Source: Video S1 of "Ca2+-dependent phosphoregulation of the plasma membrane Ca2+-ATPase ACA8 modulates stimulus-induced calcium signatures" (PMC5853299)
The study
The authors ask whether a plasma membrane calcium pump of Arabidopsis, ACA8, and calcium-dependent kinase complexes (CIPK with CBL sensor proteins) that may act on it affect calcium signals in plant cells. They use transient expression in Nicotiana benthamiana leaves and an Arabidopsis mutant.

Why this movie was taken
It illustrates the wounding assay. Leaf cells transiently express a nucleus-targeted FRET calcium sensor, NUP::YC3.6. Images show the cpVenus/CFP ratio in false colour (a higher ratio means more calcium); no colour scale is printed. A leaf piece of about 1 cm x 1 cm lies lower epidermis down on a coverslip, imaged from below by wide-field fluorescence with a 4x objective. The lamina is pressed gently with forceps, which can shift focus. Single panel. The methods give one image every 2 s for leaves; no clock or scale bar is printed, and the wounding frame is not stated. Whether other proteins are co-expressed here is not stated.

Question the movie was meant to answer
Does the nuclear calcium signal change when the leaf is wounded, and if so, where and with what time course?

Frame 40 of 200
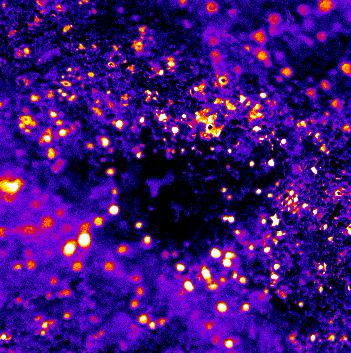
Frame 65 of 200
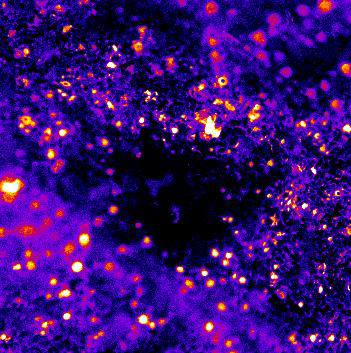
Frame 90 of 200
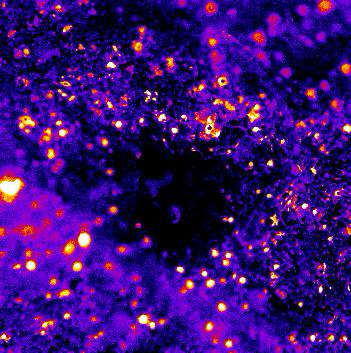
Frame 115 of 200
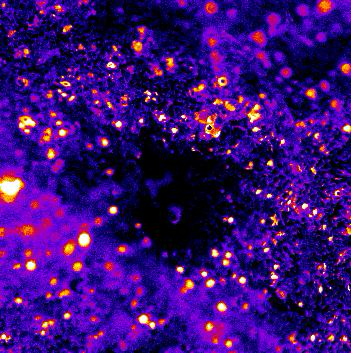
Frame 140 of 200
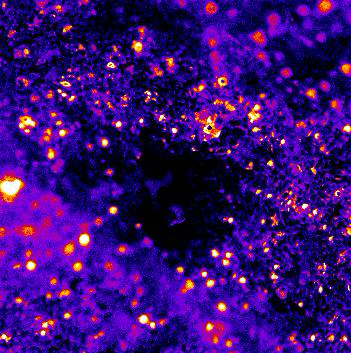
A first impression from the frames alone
A margin cell makes a switch-like second calcium plateau with a fairly abrupt start and end. The frames show a high ratio in this nucleus at frames 40-46, most of it lost by 52-57, then a second rise at about 63-69. It stays near the top of the display until about 131 and drops to a moderate ratio by about 140. The onset and offset each take about ten frames or fewer, while the plateau lasts roughly 60 frames. Slow leak or failing pumps would more naturally give a gradual drift. The shape suggests (inference) that a channel or store-release state switches on and off, or that the cell crosses a threshold. Display saturation may flatten the top and hide a changing peak.

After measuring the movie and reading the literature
Second calcium rise is real, switch shape unproven
After a leaf is pressed, one cell near the wound shows a real second calcium rise of the kind the authors describe, but its flat, switch-like top is at least partly the colour scale reaching its limit, and the rim of the same nucleus declines over the same time.

First, what could not be tested or came out against my reading. There are no raw CFP or cpVenus traces, no blockers and no second movie, so the mechanism is untested. A simulated clipped exponential decay does not fully reproduce this cell's flat core: it loses 25% by frame 120, the cell 5%. Core and rim also disagree in 4 of 16 dim nuclei, where clipping should not matter.

When a Nicotiana leaf is pressed, nuclear calcium near the wound jumps, partly recovers and rises again. The first reader picked one nucleus whose second rise looked like a switch: on, flat for 60 frames, off.

The second rise is real. In the nucleus at x=180, y=269 the display index jumps at frame 40, falls to a trough at frames 52-59 and climbs from frame 60 to about 67-72. Tissue movement is over by frame 41 and background stays level. The rise is quick, but in 39 clear second rises the times run from 6 to 45 frames, eight of them 9 or fewer.

The switch shape is not supported. The centre sits near the top of the colour scale from about frame 67 to 120. The rim of the same nucleus is dimmer; it peaks at frame 73 and has lost 34% of the second rise by frame 120. A simulated square plateau would have lost none. The centre takes 30-35 frames, about a minute, to come down, and ends above its pre-wound level. Across the movie, rims fall clearly ahead of cores in 6 of 8 bright nuclei, 1 of 6 middle and 4 of 16 dim, so the display ceiling probably contributes but is not the only cause. The rim does fall unevenly, slowly at 105-120 and faster at 120-150, so a sustained phase with a later, faster fall remains possible in this cell.

Second rises are common: 80 of 145 responding spots, against 2 of 145 before wounding and 24 of 400 away from spots. The paper describes this phase as slower, sustained, variable between cells and peaking at 1-2 min, and plots it in Figs 4, 5, 6 and S2. The trough at 30-32 s and peak at 66 s fit. In Arabidopsis, EGTA removed the second peak, which suggests calcium entry from outside; that was not tested here.

I read this as an ordinary wound second peak (about 85%), its flat top partly a display effect (about 70%). What is left as new is one cell's trace shape.

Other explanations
1. Switch-like channel or store-release state: about 5%. For: fast onset, faster late fall, and clipped exponential not reproducing the core. Against: flank falls from frame 73, end takes about 30 frames, signal stays raised. No perturbation or raw channels.
2. Fast regenerative or threshold onset with ordinary decay: about 6%. For: fast upstroke. Against: rise times run from 6 to 45 frames in 39 clear second rises, eight at 9 or fewer; the ceiling also shortens the apparent rise, and sensor steepness may.
3. Focus or movement: about 3%. For: pressing can shift focus, and the end level is raised. Against: no shift or background change at frames 60-73.
4. Overlapping second nucleus: about 1%. Against: one compact spot that stays put.

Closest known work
PMC5853299 (opened; nearest, the source): same sensor, tissue, stimulus, second-peak timing and single-cell variability. Left as new: only this one cell's trace shape.
PMC4016300 (opened): Arabidopsis, cytosolic YC3.6, forceps wounding; second smaller, more sustained peak from about 30 s; EGTA removes both peaks in interveinal epidermis and only the second in veins. Averages over tissue regions.
PMC9586480 (passages only): wound waves by apoplastic amino acids acting through GLR3.3; no plateau shape in those passages.

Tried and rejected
Nearest-colour inversion left a median residual of 10.6 and made false jumps; replaced by luma. Core extrapolated from flank reached about 270-286 with two rings but only about 226 with the third, so one ring speaks against clipping; fits were loose (r 0.67-0.83) and not used as evidence. First simulation never reached the ceiling and tested nothing; redone in a check, with the mixed result given above. Width at 90% of peak separates bright from dim only weakly (27 vs 21.5 frames), while the target core has 46 and its flank 12-15. Literature searches found no closer case.

